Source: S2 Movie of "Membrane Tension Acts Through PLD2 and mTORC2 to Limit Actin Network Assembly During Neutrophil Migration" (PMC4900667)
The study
The authors use neutrophil-like differentiated HL-60 cells (a human cell line) to study how plasma membrane tension and actin assembly are related during cell polarity and migration. They measure tension, change it experimentally, and compare control cells with cells depleted of candidate signalling proteins by shRNA.

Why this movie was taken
It is the control for the knockdown movies. The cells carry a nonsense (non-targeting) shRNA and express Hem1-GFP, a subunit of the WAVE2 complex, which regulates actin nucleation. According to the methods, cells are plated on fibronectin-coated glass with the chemoattractant fMLP (100 nM) and imaged by TIRF, which shows fluorescence close to the basal membrane; brighter grey means more Hem1-GFP there. Single greyscale panel with several cells, after an opening title card. The clock is in minutes:seconds and reads 07:30 in the last usable frame; the frame interval is not stated. Scale bar 10 µm.

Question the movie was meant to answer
Where in control cells is Hem1-GFP found at the basal membrane, how much of the cell does it cover, and how does this change over time?

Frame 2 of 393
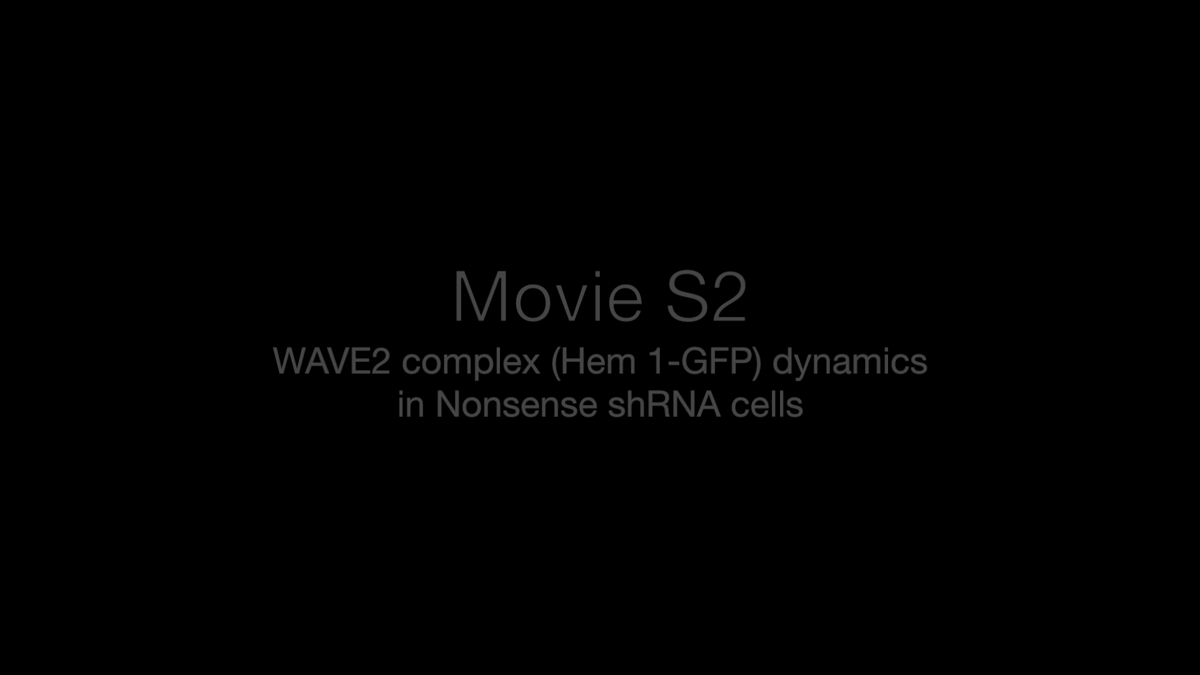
The system is the front of a migrating neutrophil-like cell, where differentiated HL-60 cells turn a chemoattractant signal into actin-driven protrusion. In neutrophils generally, fMLP binds a G-protein-coupled receptor, and downstream signals including active Rac and PIP3 recruit the WAVE2 complex, of which Hem1 is a blood-cell subunit, to the plasma membrane. There it activates Arp2/3, which nucleates branched actin that pushes the membrane outward. Earlier work shows that WAVE2 tends to travel as short-lived waves or arcs, because the actin it builds helps strip it off the membrane, so it reappears just ahead. Protrusion also stretches the membrane, and raised tension is thought to restrain further assembly, helping to limit the cell to one front.

These control cells carry non-targeting shRNA, so they should keep that feedback intact and set the baseline for the knockdowns: how much of the basal membrane Hem1-GFP occupies, in how many zones, and how long those last. TIRF reports only complex close to the glass, so a front lifted off it could be missed.

No cells are visible yet, only the title card naming Hem1-GFP and the nonsense shRNA, so whether the cells are already polarised under uniform fMLP remains unknown.

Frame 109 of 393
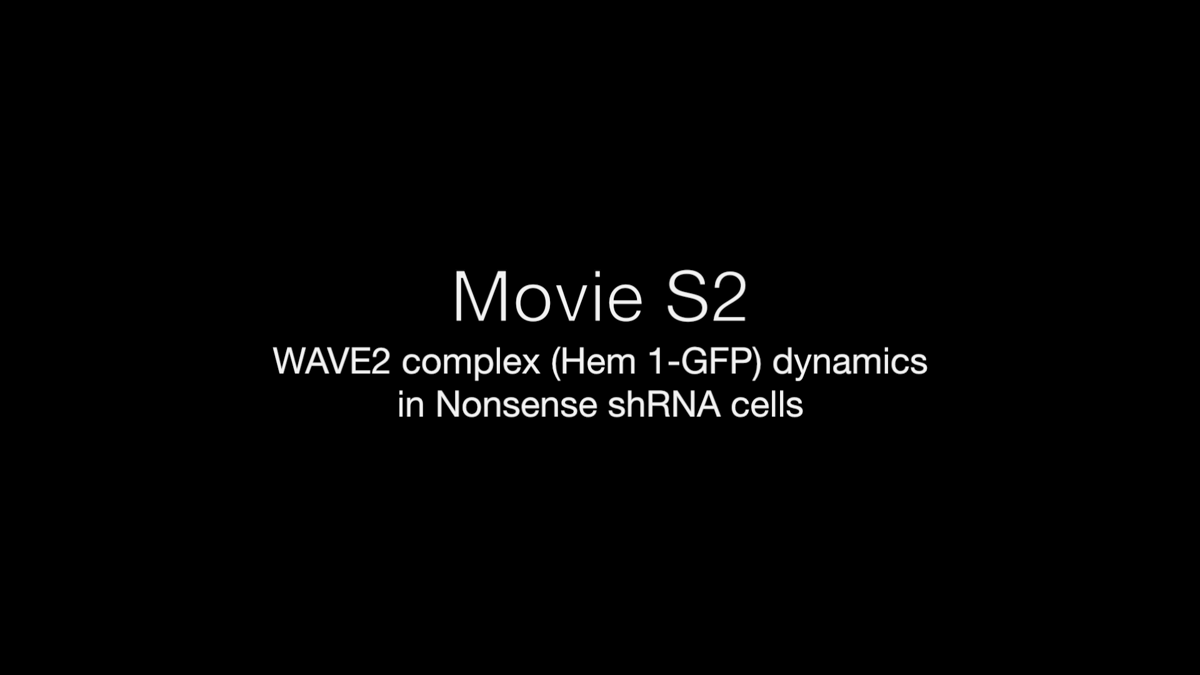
The cells have still not appeared: the title card fills this whole interval, so no biological time has been recorded and nothing can yet be said about where the control cells place Hem1-GFP, how much of the basal membrane it covers, or how long it stays there. The earlier account of WAVE2 recruitment and tension feedback therefore remains background from other work, neither supported nor weakened here.

When the cells come into view, the useful test is whether each confines WAVE2 complex to one edge and leaves the rest of its basal membrane low in signal, as expected if a single front suppresses rivals, or carries several zones at once. Because Hem1-GFP reports where the complex sits rather than actin itself, advance of the cell edge beside the signal would be needed to link it to protrusion.

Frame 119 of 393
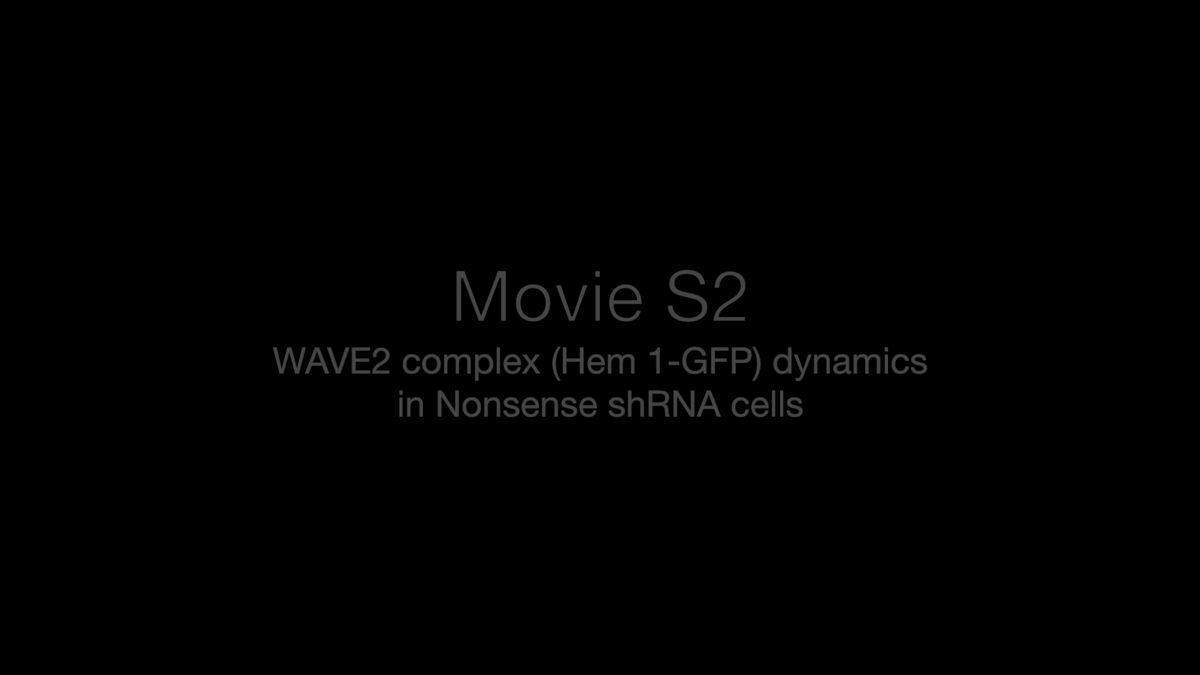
The control cells are still out of view, because the title card is only fading out, so this interval adds no evidence about where they hold the WAVE2 complex. The dimming belongs to the caption and says nothing about Hem1-GFP leaving the membrane.

One caution applies to the first images of cells. fMLP is already part of the protocol, and HL-60 cells in other studies usually polarise within a few minutes of uniform stimulation. The cells may therefore appear with fronts already established, in which case the movie would show how a front is maintained and moved rather than how it first forms. Hem1-GFP confined to one edge from the outset would fit that reading, whereas scattered patches that later merge or disappear would suggest that competition between fronts is still under way.

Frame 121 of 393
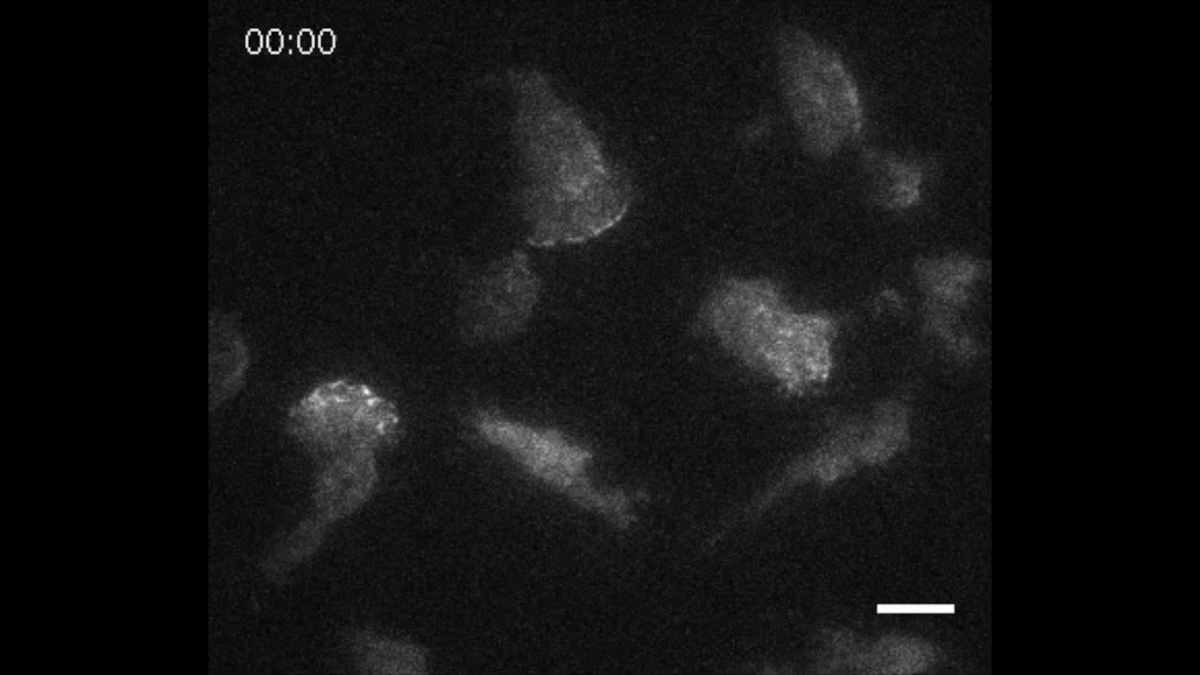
Some of the control cells are already polarised when the clock starts at 00:00, with WAVE2 complex gathered at one end, so the movie probably follows how fronts are maintained and steered more than how they first form. The clearest cell holds Hem1-GFP in a thin, nearly continuous line along its broad curved margin and narrows at the opposite end. Another concentrates it in short arcs and spots around a rounded head, leaving its long tail, presumably the contractile rear, with only dim, even signal. A third carries fine spots over a wider area, densest toward one end.

In these cells the enriched zone covers a small part of the basal membrane, as expected if one front suppresses rivals. Several neighbours show only diffuse signal, probably unbound cytosolic Hem1-GFP; they may be between bursts of recruitment, or their fronts may be lifted off the glass. One time point cannot show whether the marked edges are advancing.

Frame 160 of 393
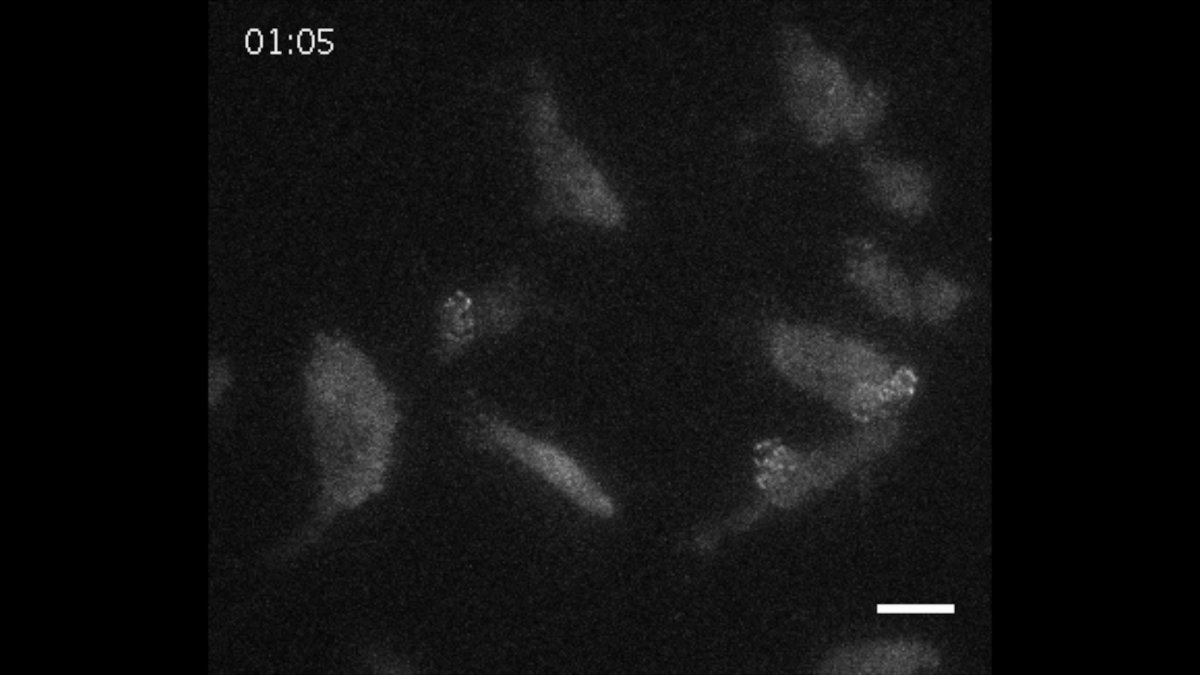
WAVE2 complex is turning over within tens of seconds, so these control cells keep replacing their fronts, which corrects my view that the movie mainly shows established ones. The cell with the broad curved margin first shortens its Hem1-GFP line to one corner, which pushes on while the rest of the edge clears. It loses the line by about 00:30 and then narrows, as expected if Arp2/3-driven protrusion stops there, although a front lifting off the glass would look similar. The long-tailed cell also loses its arcs by about 00:50.

The cell with scattered spots does the reverse: it gathers the complex into one corner, then into a sharp arc at the edge. That edge advances about 10 µm in a minute and the rear follows by about 8 µm, linking WAVE2 to protrusion. The arc later breaks into a small cluster at the tip.

The elongated cell, previously diffuse, recruits a dense patch about 5 µm wide from around 00:50 and bulges from its flank there. A similar patch grows beside the small dim cell, but it starts at 00:40 as a spot clearly outside that cell's outline, so it probably belongs to a second cell just coming close to the glass. These bursts of recruitment each cover little of the basal membrane.

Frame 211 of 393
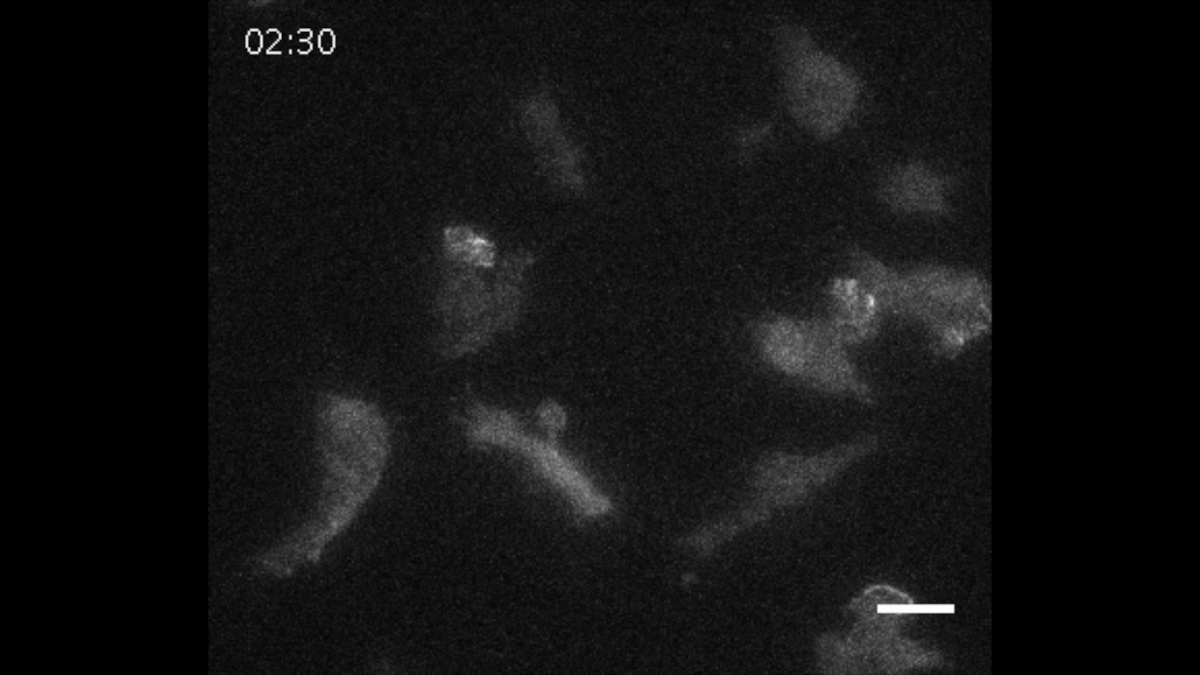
The control cells vary in how long they keep a front: some abandon one within a minute, while others renew it and move. The cell with the tip cluster loses it by 01:20, then recruits WAVE2 complex there briefly at 01:25–01:30 and again at 01:55, by which time a bud is already rising from its flank. Hem1-GFP concentrates in that bud from 02:05 as it extends, while the old front tapers to a point, so the cell turns by replacing one dominant front with another. This fits competition between fronts, through tension or limited WAVE2, though neither is measured here.

The elongated cell's flank patch disperses by about 02:00 and its bulge subsides, probably a failed front. The patch beside the small dim cell persists and moves about 9 µm with a body of its own, so my "tens of seconds" describes local turnover better than every front's lifetime. The long-tailed cell, its head now without enriched arcs, draws that head back by about 7 µm while its tail stays out, as expected for an extinguished front. Another cell, at the lower edge, forms a sharp arc as it protrudes. The spindle-shaped cell's flank bud lacks strong enrichment and could be a bleb or an early protrusion.

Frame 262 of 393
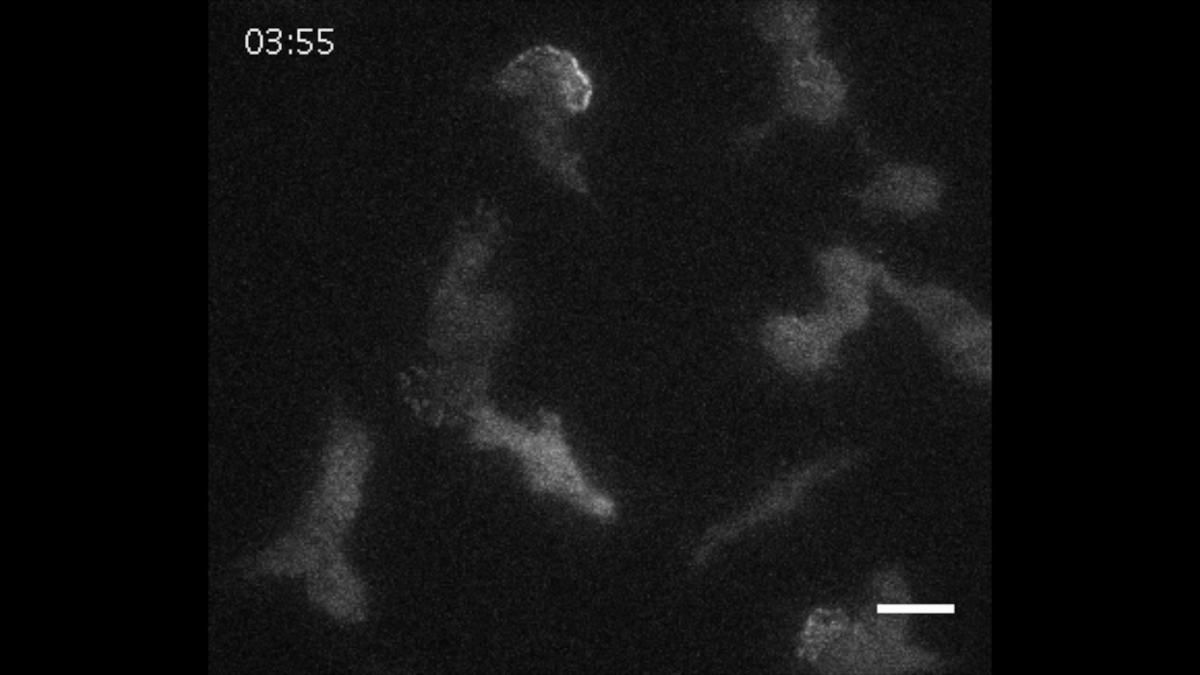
Control cells are relocating their fronts repeatedly, and a new one can arise almost anywhere on the cell, even at the former rear. The cell that held the first curved line is the clearest case. It has shrunk to a dim strip with no enrichment since about 00:30; at 03:25–03:30 it recruits WAVE2 complex as a spot at its narrow former rear. The spot spreads into an arc roughly 15–20 µm long around that end by 03:55, and the former front becomes the tail. Its polarity thus reverses with no rival front visible in between, probably through self-reinforcing recruitment once inhibition had faded. The long-tailed cell recruits complex near its tail from about 02:40 and pushes out a branch there, which dims by 03:45, so I was too quick to treat that tail as a fixed contractile rear.

At the lower edge, a cell's arc breaks up and is gone by 03:10; a patch then forms on another flank by 03:40. The turning cell retracts its old pointed end, but its new front also loses Hem1-GFP after about 03:10.

Patches sit at opposite ends of the small dim cell and the body beside it around 02:55–03:10; the upper then fades while the lower persists. Because these are probably two overlapping cells, the patches do not show rival fronts within one. The spindle-shaped cell's bud stays unenriched and shrinks, suggesting a bleb or stalled protrusion.

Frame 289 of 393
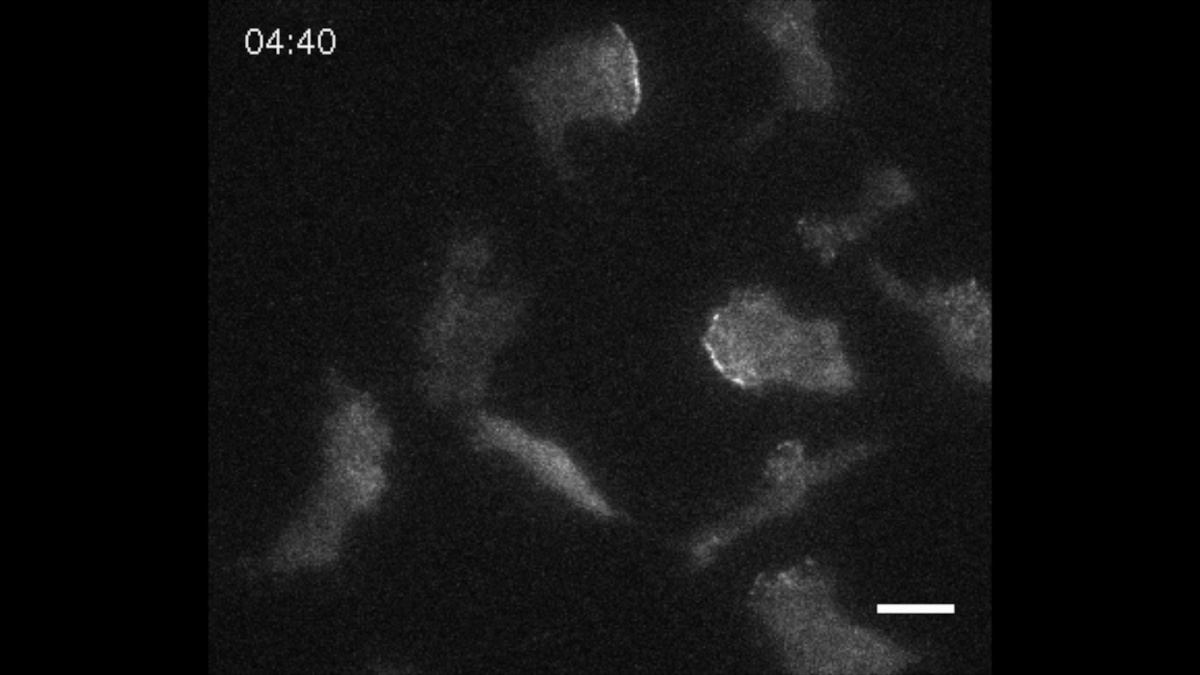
Control cells are concentrating WAVE2 complex into thin lines at advancing edges. The turning cell, bent and diffuse at 03:55, shows how, and it builds this front at its original rear, opposite the bud it has abandoned. That lobe is already spreading when spots of Hem1-GFP appear along it from about 04:05. The spots fill it by 04:25–04:30, when enriched membrane covers about 8% of the cell's footprint, then thin out in the interior as an edge arc sharpens by 04:40, when the figure is about 3%. The edge moves about 8 µm over the interval and the opposite arm draws in. Outward-moving waves that leave inhibited membrane behind could explain this, probably through actin-dependent removal of WAVE2. The covered area thus peaks early, then shrinks.

The cell that reversed keeps its arc for the whole interval, straightening it as the front advances about 6 µm and the tail shortens. The lower-edge cell also advances, but its arc breaks into spots. A thin cell raises an enriched flank bud while one tip also brightens, perhaps rival fronts.

The lower of the two opposed patches disperses by about 04:15. A brighter and a dimmer body can now be told apart there, which strengthens the reading of two overlapping cells.

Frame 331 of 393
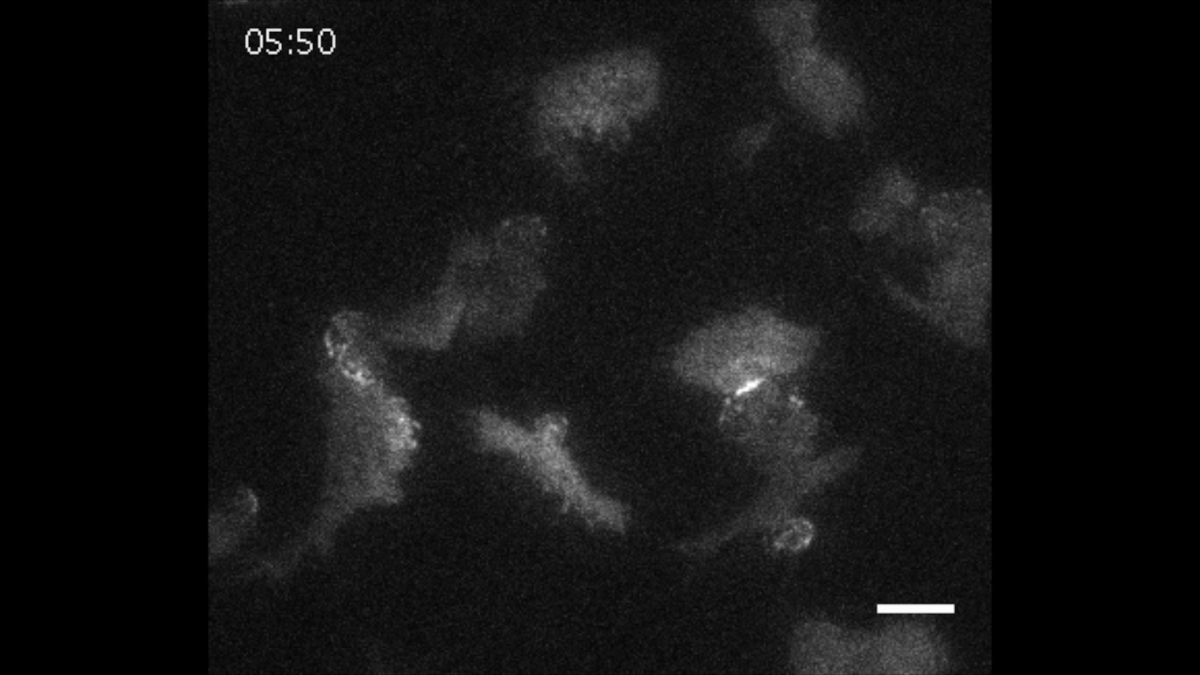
Control cells keep trading one WAVE2 front for another, and the thin cell shows competition being settled, then reopened. Its tip patch fades while its flank bud gathers Hem1-GFP into a ring by about 04:50, then a leading arc by 05:25, and advances about 7 µm. This supports my suggestion of rival fronts. The bud stops advancing at about 05:15, close to the cell that had turned, and a small ring appears on its opposite flank from 05:40, perhaps a new front as the first is blocked. A dense line then forms at the contact from 05:45, while the bud's own arc breaks into spots on either side. Contact may stimulate recruitment, but two apposed membranes could simply add their signals.

The cell at the right margin repeats the patch-to-arc sequence (05:00–05:15) before dimming. The two established arcs disperse by about 05:25 and those edges stop advancing; the reversed cell's arc had lasted about 1 min 45 s.

The two overlapping cells are now separating. The brighter extends an arm that carries a spotted patch and touches the long-tailed cell, which has its own broad zone along one flank. The dimmer withdraws its lower lobe and recruits a patch at its upper end at about 05:10–05:40.

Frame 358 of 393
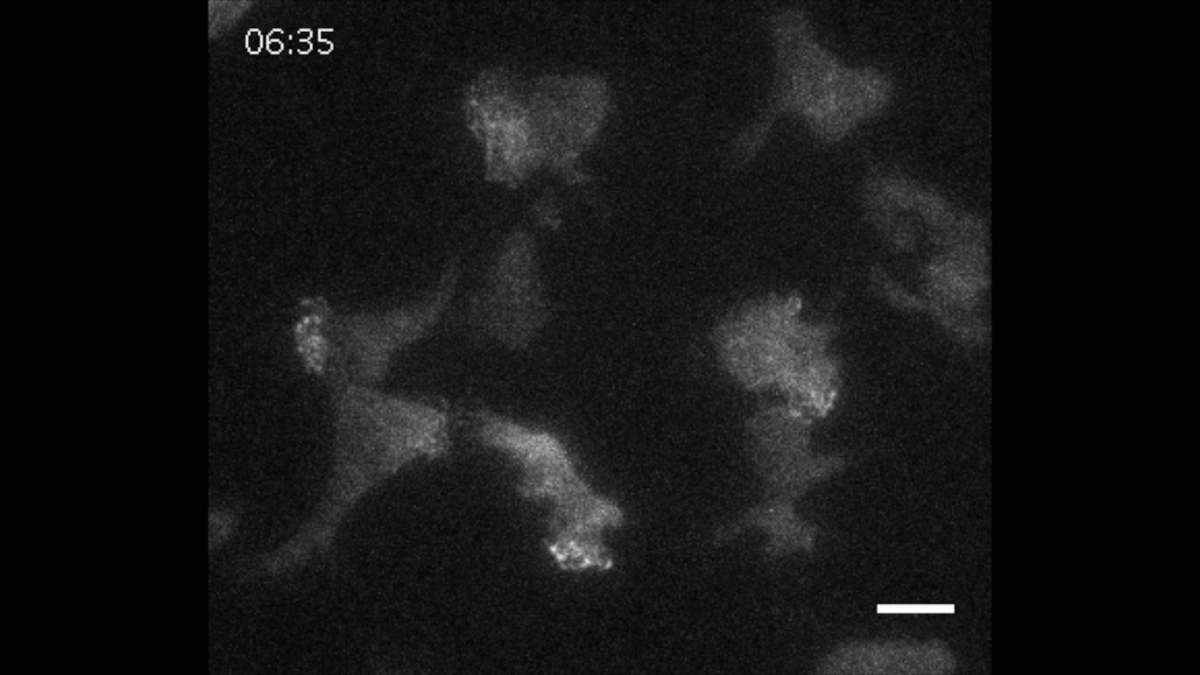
Control cells are starting new fronts where old ones have gone, again going from spots to an edge. The spindle-shaped cell, previously without strong enrichment, recruits Hem1-GFP as spots across one end at 06:20, then gathers it into a band about 8 µm wide at the margin by 06:35, as that end extends about 5 µm. The uppermost cell, which had already reversed once, now enriches the side opposite its last arc. From 06:10 to 06:35 that side advances nearly 7 µm and the abandoned side draws in by about 3.5 µm, showing whole-cell movement behind the new front.

At the contact, the bud's own spots fade by about 06:00, and the dense line breaks into spots by 06:05–06:10. Those spots persist in the formerly bent cell, then shift into a lobe pushing past its neighbour, so that cell probably supplied much of the line. The thin cell also loses its opposite ring, which was therefore a short-lived front.

The arm beside the long-tailed cell keeps its spotted patch at its far end, while the body behind it stretches into a trailing tail. The long-tailed cell meanwhile loses most of the enrichment along its flank.

